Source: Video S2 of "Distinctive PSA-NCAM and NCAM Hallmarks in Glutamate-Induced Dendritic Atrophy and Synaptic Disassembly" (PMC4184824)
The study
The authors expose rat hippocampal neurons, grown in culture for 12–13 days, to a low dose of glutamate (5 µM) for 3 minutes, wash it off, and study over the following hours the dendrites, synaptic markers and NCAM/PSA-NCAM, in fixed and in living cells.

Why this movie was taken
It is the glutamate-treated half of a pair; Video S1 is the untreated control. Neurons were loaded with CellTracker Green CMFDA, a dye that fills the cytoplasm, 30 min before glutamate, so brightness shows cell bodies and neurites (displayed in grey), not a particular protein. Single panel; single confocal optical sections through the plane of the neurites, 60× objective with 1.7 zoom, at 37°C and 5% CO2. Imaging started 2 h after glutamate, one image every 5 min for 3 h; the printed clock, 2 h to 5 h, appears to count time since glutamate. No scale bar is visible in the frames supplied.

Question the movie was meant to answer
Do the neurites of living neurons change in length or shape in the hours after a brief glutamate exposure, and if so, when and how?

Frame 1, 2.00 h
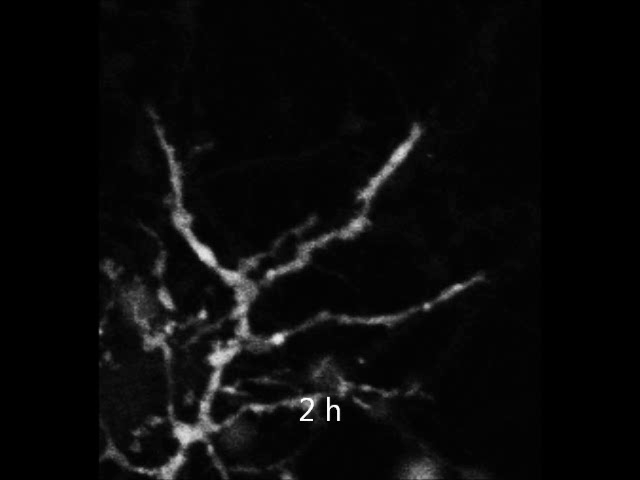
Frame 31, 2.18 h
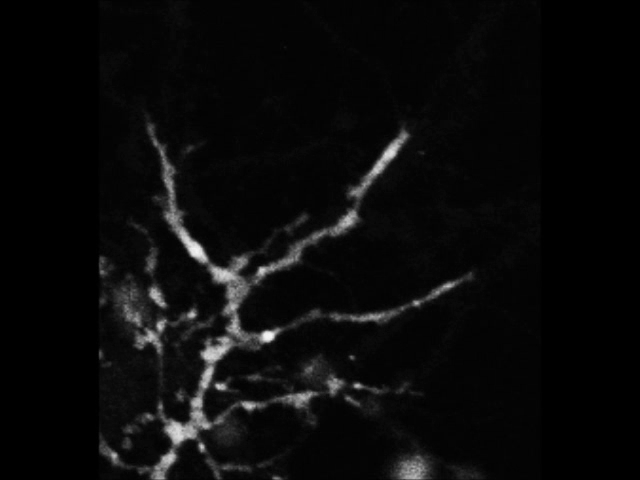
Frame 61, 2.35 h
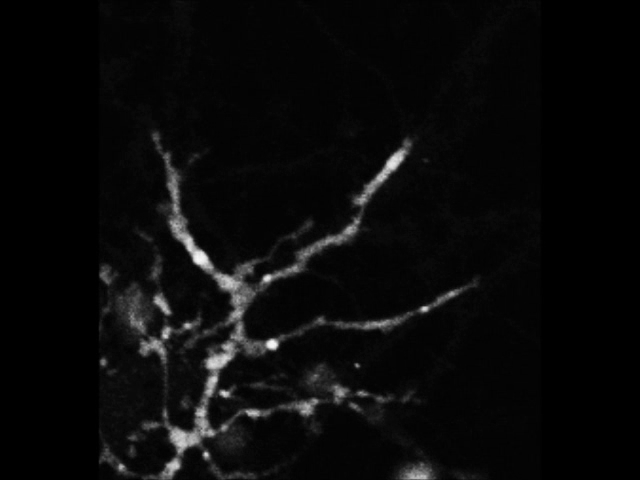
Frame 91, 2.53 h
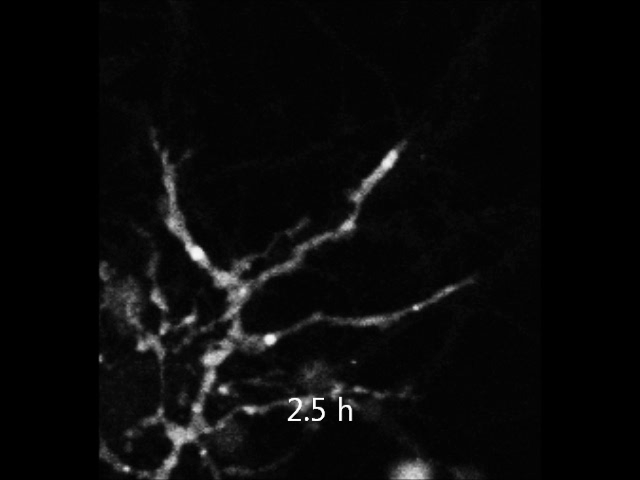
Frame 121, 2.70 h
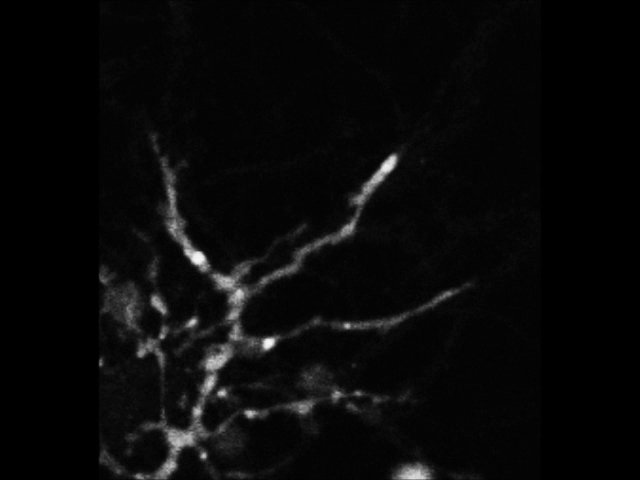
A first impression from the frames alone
Loss is confined to the segments beyond a kink, while the proximal segments keep their length. Seen: in the upper right branch the fork-to-kink distance is almost the same at 2 h and 5 h, while the kink-to-visible-tip segment is roughly half as long (rough reading from the contact sheets). The left branch also keeps its bead and bend, and nearly all its loss lies beyond the bend. The side branch loses its far end. Known: dendrites are held by adhesions and synaptic contacts, and microtubules thin out distally. Inference: kinks may mark adhesion or contact points where retraction stops, so each branch gives up a unit set by its next anchor and not a fixed fraction of its length. This bears on NCAM because the stopping points would be where adhesion remains strong.

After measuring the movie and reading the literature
Dendrites shorten from tips; kinks unproven as stops
In one glutamate-treated neuron three of three dendrite branches shorten mainly from their tips inward, but no tip has come back as far as its bend by the end of the film, so the idea that bends stop the loss was never put to the test, and one of the three bends is itself pulled flatter.

First, what could not be shown. The idea that bends stop retraction needs tips that arrive at bends. In this movie 0 of 3 do, and no other opened movie holds a treated cell with a retracting tip. I also withdraw a point from my first report: measured against its side-twig junction (87-96 px from the bead), the left tip ends at 85-93 px, so it reaches the junction but is not shown to pass it. That result is compatible with a local stop.

What is seen: in one treated neuron, 18 distinct images, 3 of 3 branches lose visible length at the far end and 2 of 3 keep the inner part within 5%. The upper right branch fits the first reader best: fork to kink 132 to 126 px, kink to tip 122 to 60 px, with a bright bead travelling inward 47 px, which fading alone cannot produce. The left branch loses 44% beyond its bead but also 16% inside it. The side branch keeps its inner path (118 to 124 px), while its outer loss depends on the threshold and may include dimming. In the control the main kink-to-tip length does not fall (97 to 100 px), though another terminal piece goes from 53 to 49 px.

Why I do not accept kinks as the boundary: in the one branch with a usable landmark beyond the kink, that landmark is about as stable as the inner part (27 to 24 px straight line, no trend; 27 to 22 px by path), so loss starts at the tip. Any tip-inward loss that has not reached the kink looks 'confined beyond the kink'. The upper right tip slows from 5.4 to 2.1 px per image, but well away from the kink, and then runs at 4.0 px per image again. One of three kinks flattens, by 63%, against 14% in one control kink; it is not a fixed point.

Plain tip-inward retraction is my choice, about 75%. Against it stand the slowing at the left junction and 13-16% shortening in two inner pieces. Tension, adhesion and NCAM are untested; nothing here is labelled for them.

The source paper reports the shortening and shows this field (Fig 3B), with total length only (Fig 3C). Terminal-dendrite retraction is followed in PMC8363002 and straightening under tension in axons in PMC5478281. What is left is a lead from one flattening kink in one cell.

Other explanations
1. Kinks are adhesion anchors that stop retraction (first reader), about 7%. For: upper right kink stays near its place. Against: no tip reaches a kink (0 of 3), loss does not start at the kink (1 of 1), one of three kinks flattens. Not excluded, since arrest was never tested.
2. Side-twig junctions or other contacts slow the tip, about 20% (can coexist). For: left tip ends at the junction. Against: one event, the movie ends there, the twig itself fades.
3. Kinks are lateral attachments that hold shape only, about 25% (can coexist). For: side kink holds to ~3.5 h then flattens. Against: one kink; spur does not clearly lengthen first.
4. Distal ends leave focus or dim below display: about 5% for upper right (bead travels 47 px), about 40% as a contributor on the side branch (threshold-dependent; dim processes beyond tips).
5. Uniform contraction of the arbor, below 3% as sole cause (upper right -5% against -51%); a small added contraction is likely.
6. Sparse distal microtubules make tips go first: plausible, untestable here.

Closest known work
PMC4184824 (source, opened): nearest; same field, same shortening, total terminal-branch length only.
PMC8363002 (opened, passages): time-lapse of terminal dendrites scored for extension, retraction and pruning in cortical neurons; same tip-based retraction, GluN2B mutant, no kink analysis in the passages read.
PMC5478281 (opened, passages): axon shaft zippering as adhesion against tension, paths straightening under pull; nearest to the side-kink flattening, but olfactory axons, no glutamate.
PMC7550751, PMC3788765 (search abstracts only): integrin/syndecan-driven neurite retraction; dendritic filopodia contacts.
Left as new: only the within-branch split and one flattening kink in one cell.

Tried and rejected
Withdrawn: 'the left tip retreats ~10 px past a twig junction' (by eye); the measurement puts tip and junction at the same place within error. Rejected: spur stretches before release (height 10-13 px to image 11, then falls). Global phase correlation gave unstable shifts. Template tracking of the left bend may slip, so kymograph peaks were used. Threshold-60 tip lengths, and threshold-40 on the side branch after mid-movie, broke at gaps and were not used. The twig end was faint after image 12, so later junction positions are less certain.

